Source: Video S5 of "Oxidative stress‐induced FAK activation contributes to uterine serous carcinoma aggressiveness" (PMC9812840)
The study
The authors compare tyrosine kinase activity in two types of human endometrial cancer, then use cultured cells, spheroids and mouse grafts to study focal adhesion kinase (FAK) and reactive oxygen species in uterine serous carcinoma.

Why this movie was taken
It belongs to a set of single-cell tracking films of ARK-1 cells, a human uterine serous carcinoma line, left untreated or given different doses of hydrogen peroxide (H2O2), a source of oxidative stress. This film is the 50 µM H2O2 condition; untreated and 100 µM films are separate. Cells were seeded sparsely in a 96-well plate (3000 per well), left 24 h to attach, then treated. One panel, greyscale transmitted light, no fluorescent marker, 20× objective. The methods give one image every 20 min for 20 h; the file has 54 frames, so its exact span is unsure. No clock, scale bar or track overlay is visible in the first and last frames.

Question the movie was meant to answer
How do individual ARK-1 cells behave and move over hours in 50 µM H2O2?

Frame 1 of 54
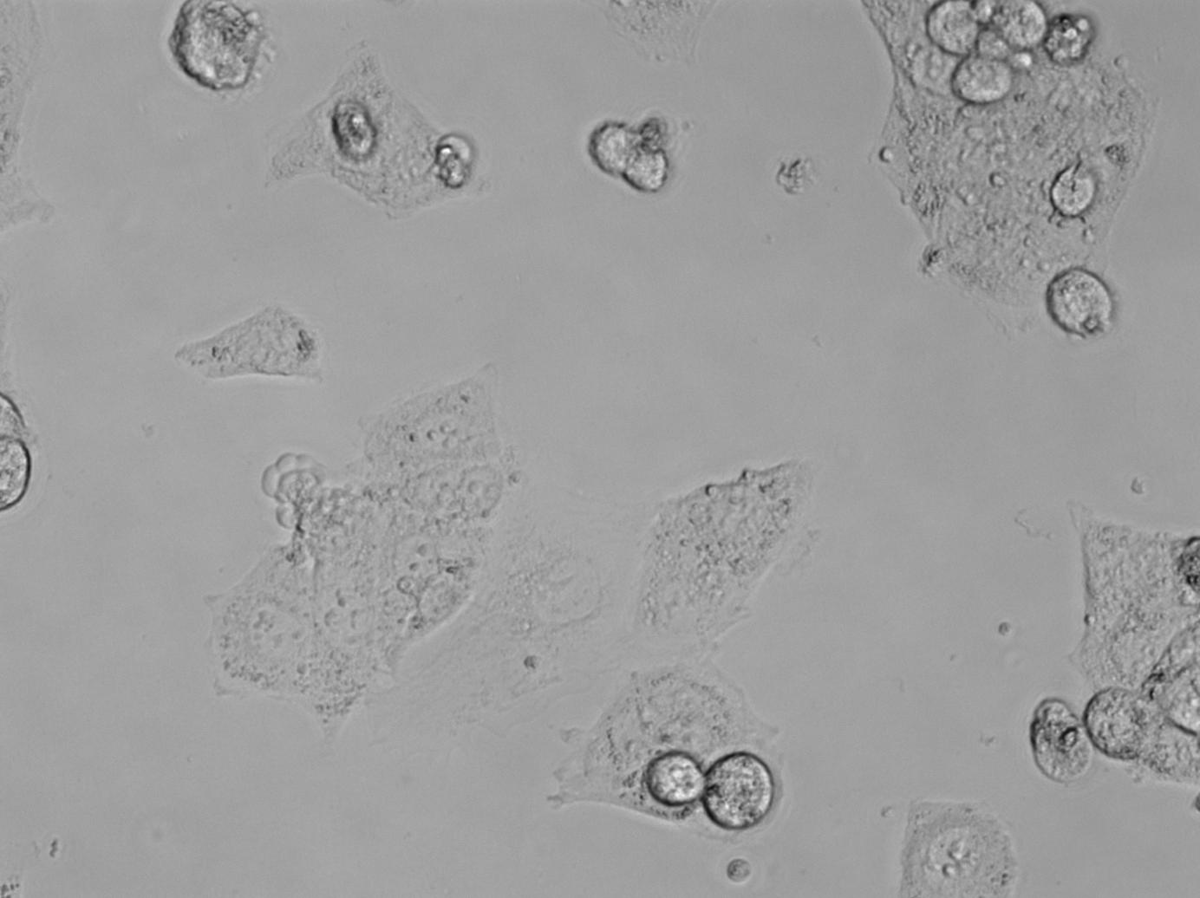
ARK-1 cells are epithelial carcinoma cells that live by gripping their substrate: integrins cluster into focal adhesions, FAK and Src signal there, and actin pushes thin lamellae forward while myosin retracts the rear. H2O2 enters such cells, partly through aquaporins, and oxidizes reactive cysteines. In other cells, modest doses can inhibit tyrosine phosphatases and so raise FAK signalling, whereas larger doses overwhelm peroxiredoxins and catalase and cause damage. The film asks which way 50 µM tips adhesion, movement and survival.

At the start, many cells are firmly attached. They lie so flat that they barely refract light, with nucleoli visible in several nuclei and granular cytoplasm, probably rich in organelles and vesicles. Some are solitary, including a tapered cell that looks polarized, though its direction of travel cannot be known yet. Others keep epithelial contacts in islands, whose free edges end in pointed corners, probably anchored by adhesions.

Rounded, refractile cells sit beside or on top of spread ones; they could be mitotic, poorly attached or dying. At the edge of the central island, a cluster of smooth bulges suggests blebbing, where membrane lifts off the actin cortex, possibly in a dying cell. Because time since treatment is unknown, none of this can yet be attributed to peroxide.

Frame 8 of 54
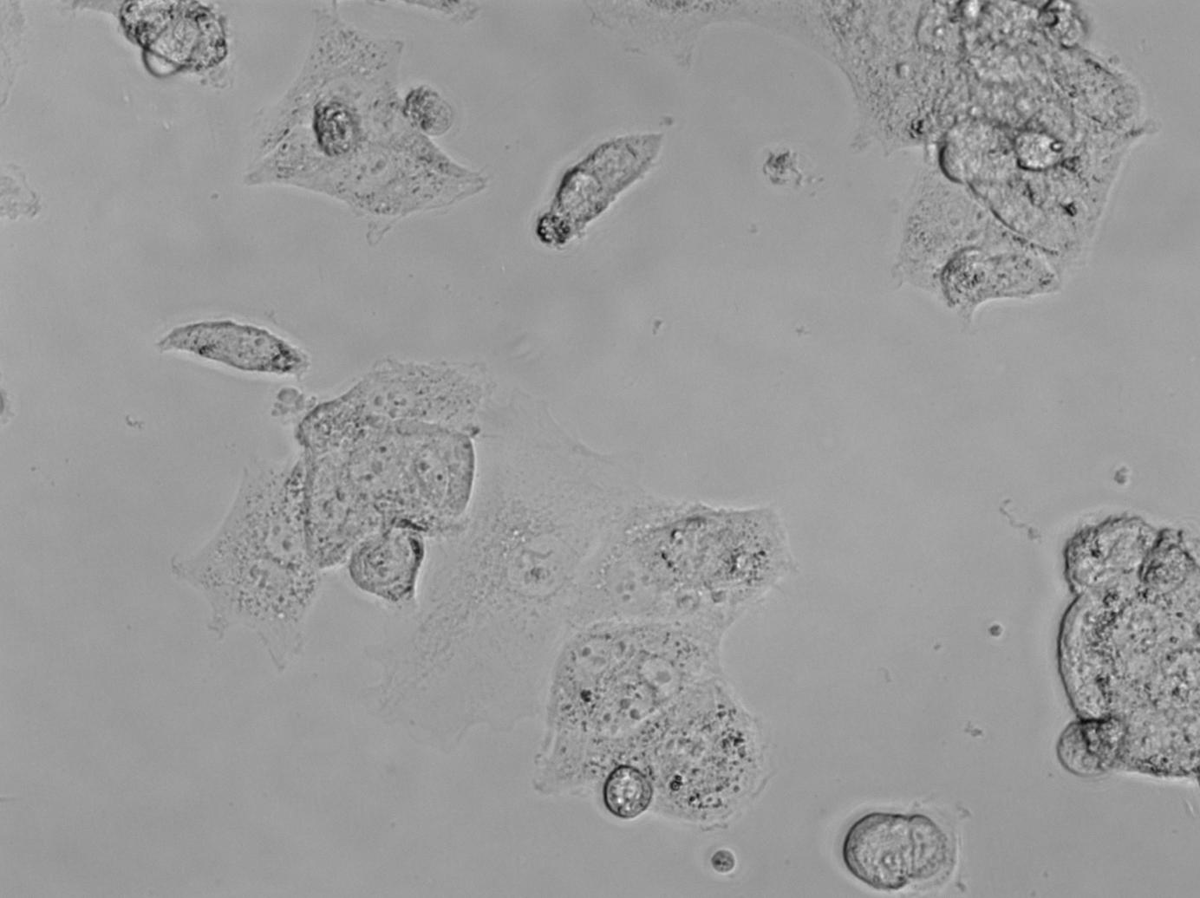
ARK-1 cells are still dividing and gripping their substrate, so oxidative stress has not shut down the cell cycle or adhesion across this population. The solitary cell at the lower edge gives the clearest case: it lay flat with visible nucleoli, rounded up, became two blebbing bodies, and is now a close pair beginning to flatten. This is what mitosis looks like, with adhesions dismantled, the cortex stiffened, and actomyosin cleaving the cell. At one image per 20 min, the whole sequence takes under two hours.

The flat cell at the outer end of the central island probably divided too. It had one nucleus, rounded within one frame, appeared as two bodies, then spread again, and two nuclei now lie in the area it occupied.

Several rounded cells have since respread, so they were viable. The larger of the pair beside the lower island flattened into a granular cell, and the isolated lobed cell stretched into a spindle carrying a dark clump, probably debris. Renewed integrin adhesion and actin protrusion would explain both.

The right-hand island went the other way, pulling its angular edge into a thick, smooth bulge, probably by actomyosin contraction with adhesion loss. Without the untreated film, neither behaviour can be credited to peroxide.

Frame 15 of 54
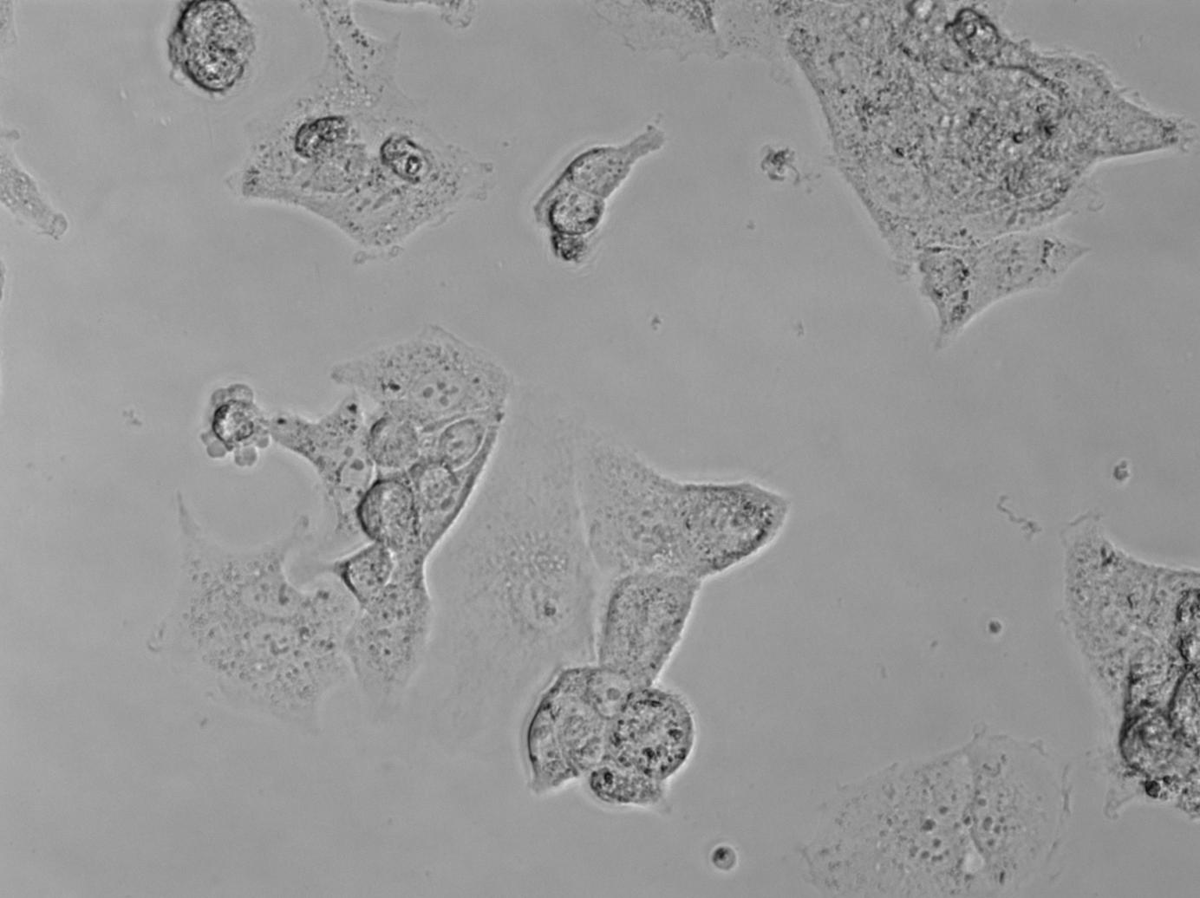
ARK-1 cells keep switching between spreading and contraction, and much of the contraction is reversible. The dividing cell beneath the islands has completed its cycle: its two daughters flattened within about three frames and now lie side by side with ruffled free edges, so integrin adhesion and actin protrusion recovered fast. The right-hand island also re-extended a thin sheet from its bulging corner, so the adhesion loss I inferred there was at most temporary.

The lower island moved the opposite way. It stayed spread until late in the interval, then its granular cell thickened and rounded within about two frames. Mitotic entry or actomyosin contraction could explain this.

At the central island, the slender cell from above made contact, shortened and then flattened along the edge. The small cell beside it, which carried bleb-like bulges there from the start, probably is the one that rounded within one frame and is now ringed by large blebs, joined to its flat neighbour by a narrow contact. Loss of adhesion with high cortical tension would produce this; it could be dying. Meanwhile the spindle carrying a clump barely moved, so polarized shape alone did not produce migration.

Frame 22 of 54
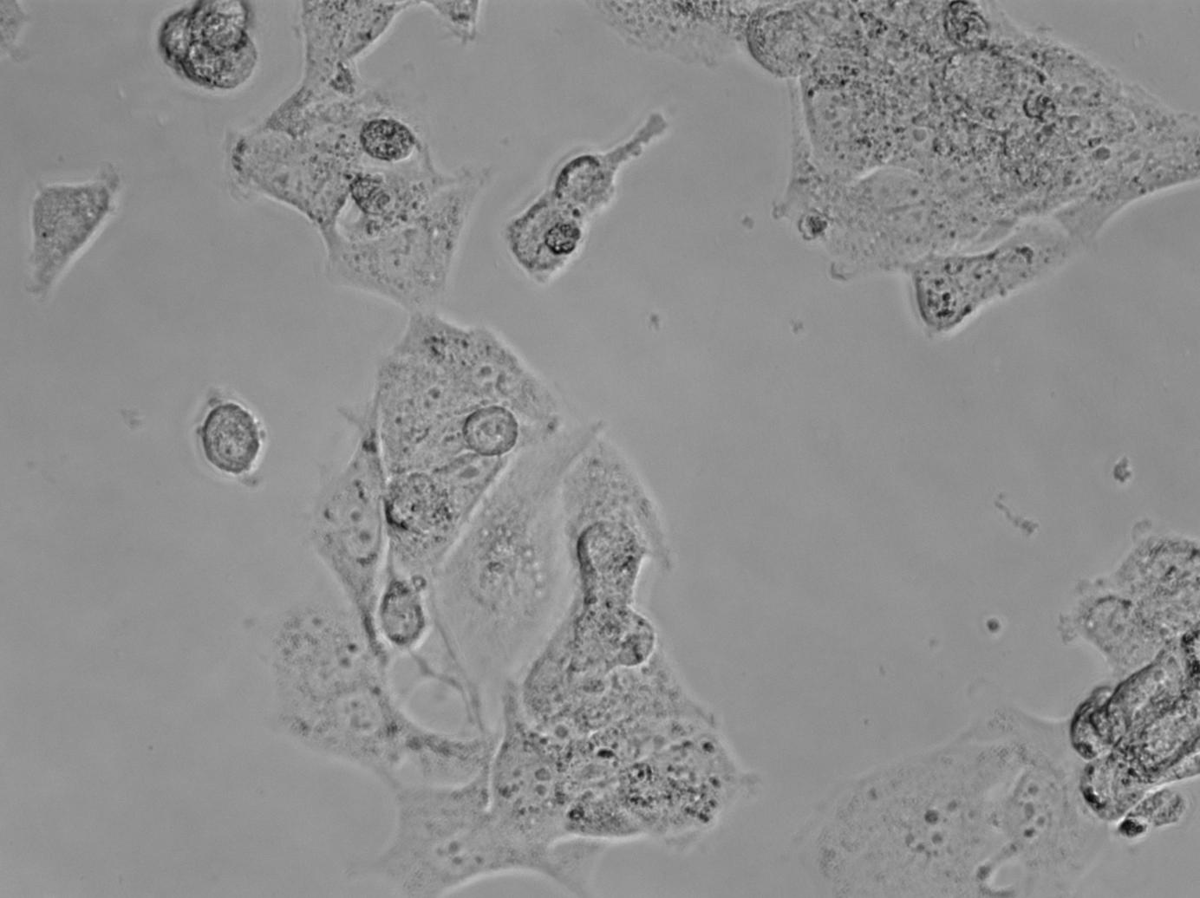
ARK-1 cells are rebuilding adhesions and moving in, so contraction again proves reversible. The lower island stayed compact for about two frames, then spread into a broad granular sheet over the next few. I saw no clear cleavage, which favours actomyosin contraction over mitosis for its earlier rounding, although blebs at its edge leave this open. Its upper neighbour rounded into a sphere within one frame and, two frames later, had given way to two blebbing bodies with a cleft between them, as in cytokinesis, so it probably divided. Overlap with a flat cell there, which then extended a thin lamella, keeps this short of certain.

The blebbing cell beside the central island corrects my reading that it could be dying: its blebs swelled, shrank, reappeared and largely retracted, leaving a smooth oval. That requires actin cortex regrowing under the detached membrane, so the cell is probably alive, though it has lost its neighbour and is still poorly attached.

A solitary cell crawled in from the left edge and drew in its rear, showing true migration. Flat cells also spread out from neighbouring groups and bridged the central, upper-left and lower islands, probably through Rac-driven protrusion. Not everything spread: the right-edge cluster heaped into thick lobes.

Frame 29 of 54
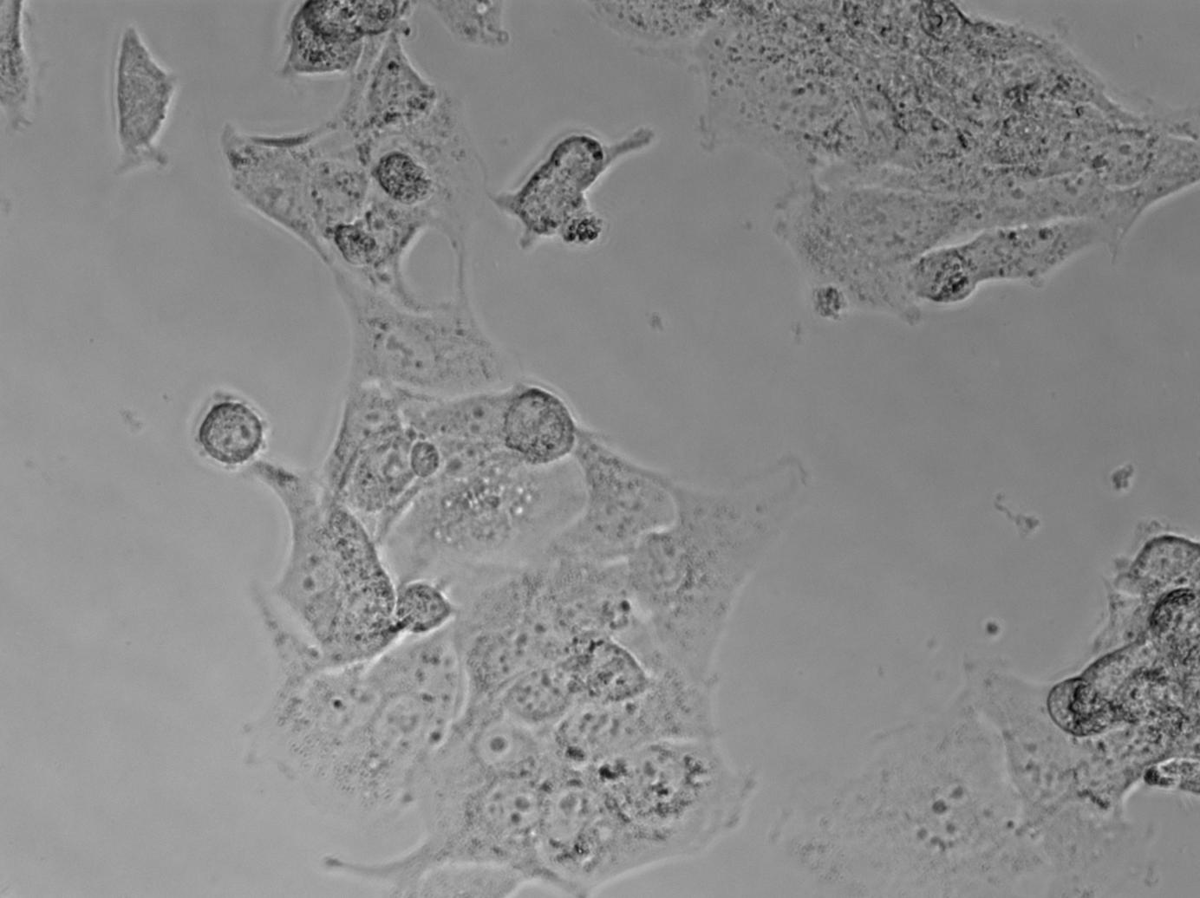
ARK-1 cells are joining islands into one broader group, combining spreading with crawling, so 50 µM H2O2 has not immobilized them by this stage. Between the upper-left and central islands, a narrow cell bridge widened over several frames, while flat cells closed the open gap between the central and lower islands. A thin, pointed lamella advanced from the group's free edge, probably by actin polymerization on new integrin adhesions.

Contracted cells also recovered. Beside the central island, a granular cell went from round to elongated, then spread against its flat neighbour within about four frames, and the lower island's rounded cells mostly flattened. The solitary migrant stretched into a spindle, moved by about its own length and shortened again, consistent with protrusion followed by rear retraction.

Recovery is uneven. The formerly blebbing cell is now a lone sphere with only small surface blebs; it shifted and returned without spreading, so it is probably only loosely tethered, and a neighbour's thin process has stretched up to it. At the end of the central island nearest the right, a spread cell rounded up, perhaps entering mitosis. The right-edge cluster remained mostly heaped.

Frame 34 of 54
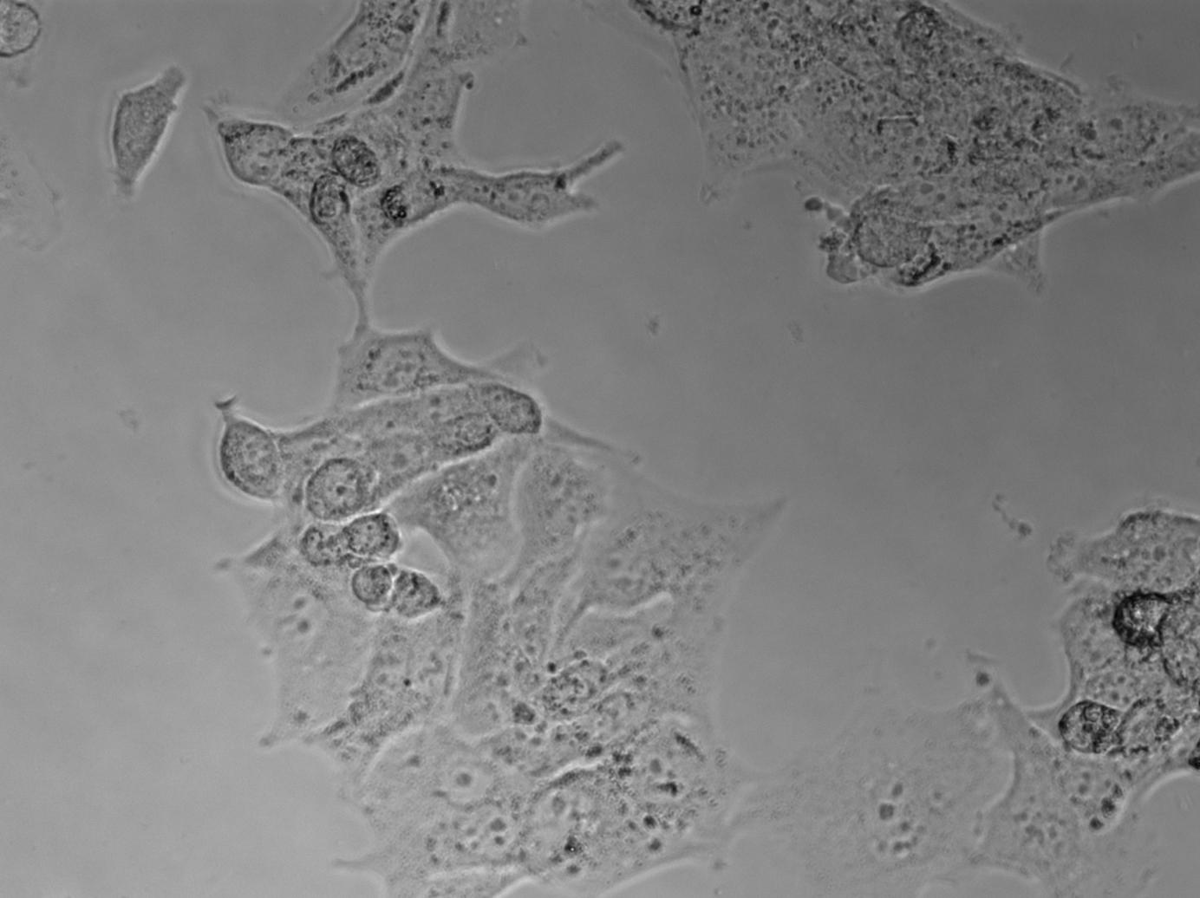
ARK-1 cells are completing division while the contacts between them are pulled and remade. At the right end of the central island, a round cell cleaved into two bodies within one frame, then the daughters flattened side by side over the next three. Cytokinesis and re-adhesion therefore still work in 50 µM H2O2.

The broad bridge to the upper-left island thinned to a strand within two frames but held, probably stretched by actomyosin tension between persisting adhesions. This weakens my picture of steady merging. The granular cell's recovery was also temporary: it drew up into compact rounded bodies, with division or simple contraction both possible.

Two compact cells did the reverse. The lone sphere, the cell that blebbed so strongly earlier, became oval, put out a short process and joined the central island, so my "loosely tethered" reading was at most temporary and the cell has regained grip. The lobed cell elongated and reached the upper-left island, keeping its forked process. At the upper-right group's lower edge, one cell thickened and then formed bulges, whose fate is unclear.

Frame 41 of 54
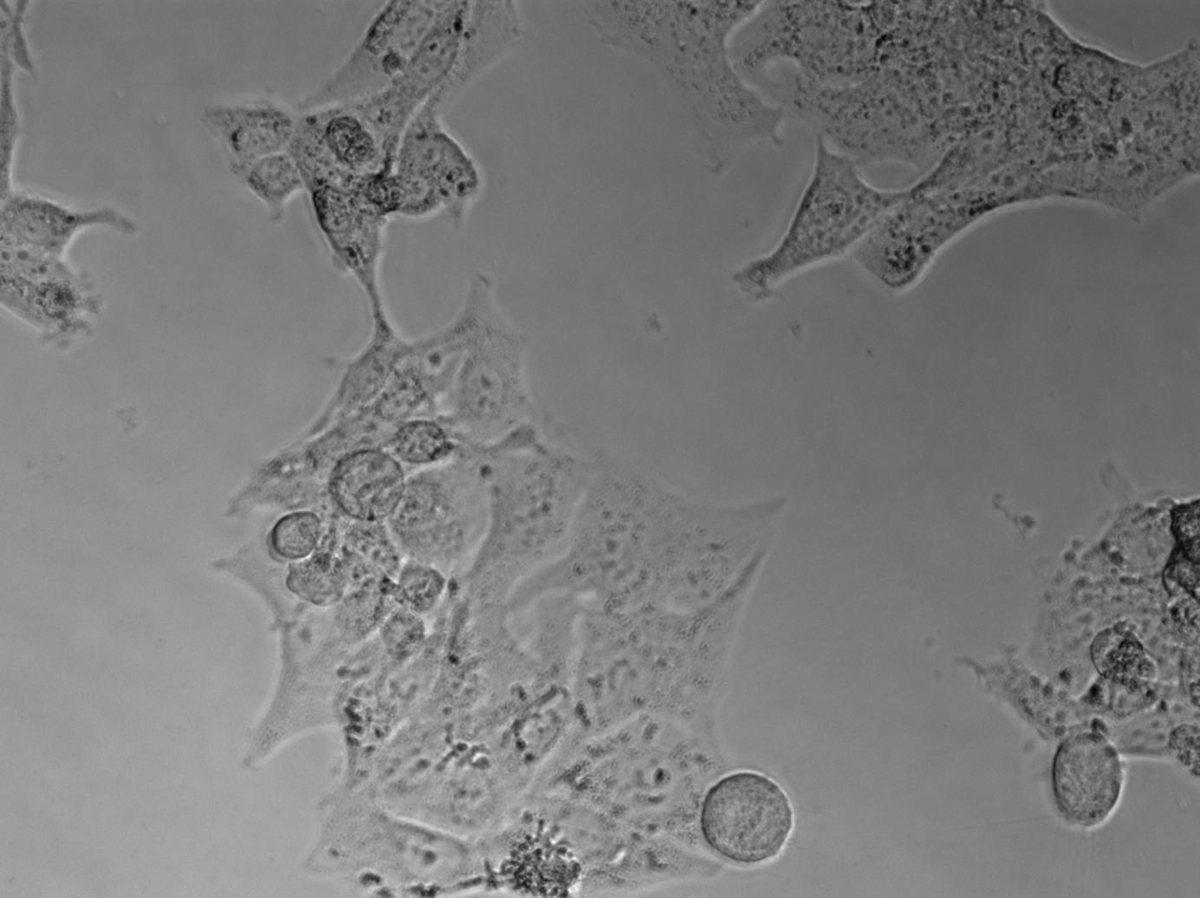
ARK-1 cells are rounding up in larger numbers, and several are dividing, so cell-cycle progression continues in 50 µM H2O2. At the left of the upper-left island, one cell became a sphere, split into two briefly blebbing bodies a frame later, and left two flattened daughters. The cell at the foot of the bridge rounded, later appeared as paired bodies and respread, probably also by division, while the bridge held. The formerly blebbing cell, now on the central island, stayed spherical and swelled slightly over about six frames, then became two smaller bodies within one frame. Cytokinesis fits best, so strong blebbing had not ended its cycle.

The two daughters of the early solitary division lay spread between the lower island and the right-edge cluster. Their sheets drew in, a hole opened between them, and then both rounded within the same frame. They are probably entering mitosis together, about 12 h after their mother cleaved by nominal timing. Sister cells often keep similar cycle lengths, as measured in leukaemia cells (PMC6303304).

At the upper-right group, the bulging cell respread within two frames, resolving its fate as recovery. Gaps later opened there and a tapered cell stretched outward, probably as tension parted contacts. A granular clump appeared on the lower island, possibly debris from a dead cell, though I saw no death.

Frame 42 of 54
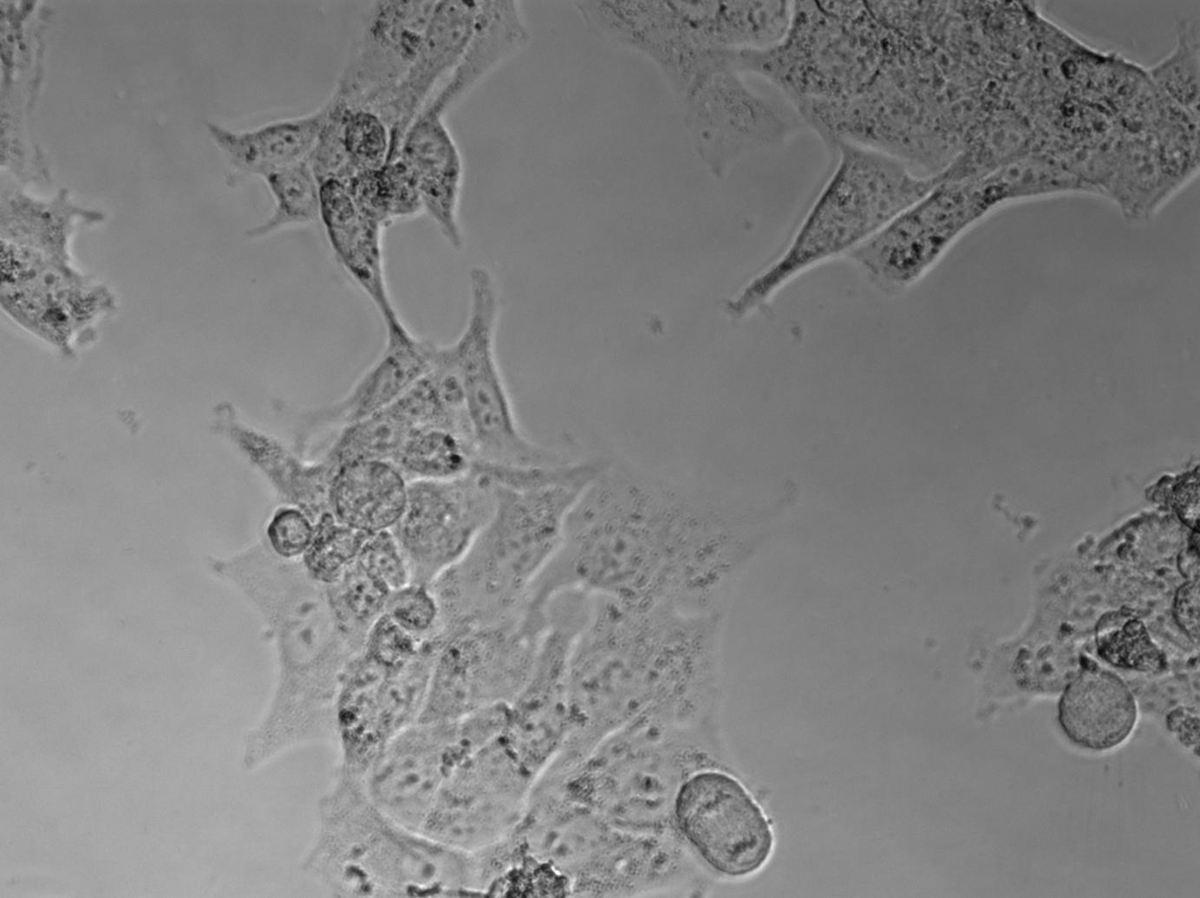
ARK-1 cells are progressing through mitosis at the lower island. The large rounded cell at its edge, probably one of the two sisters, changed from a sphere to an oval within one frame, and two dark bars, probably the separated chromosome sets, lie near its poles across a paler midzone. This fits anaphase, when spindle elongation stretches the cell as chromosomes separate. No cleavage furrow is visible yet, but the change strengthens my guess that this cell was entering mitosis. The rounded cell at the right-edge cluster, the probable sister, went from oval to nearly spherical, consistent with cortical tension rising before division, although simple detachment remains possible.

Interphase cells kept remodelling their adhesions. The two daughters at the upper-left island drew out pointed processes, so they are regaining grip, and a thin lamella spread beneath the upper-right group. Elsewhere, tension won: the broad cell at the foot of the bridge narrowed into a thicker column, and the lower island's pointed corner retracted, leaving faint traces that are probably retraction fibres. The bridge still held.

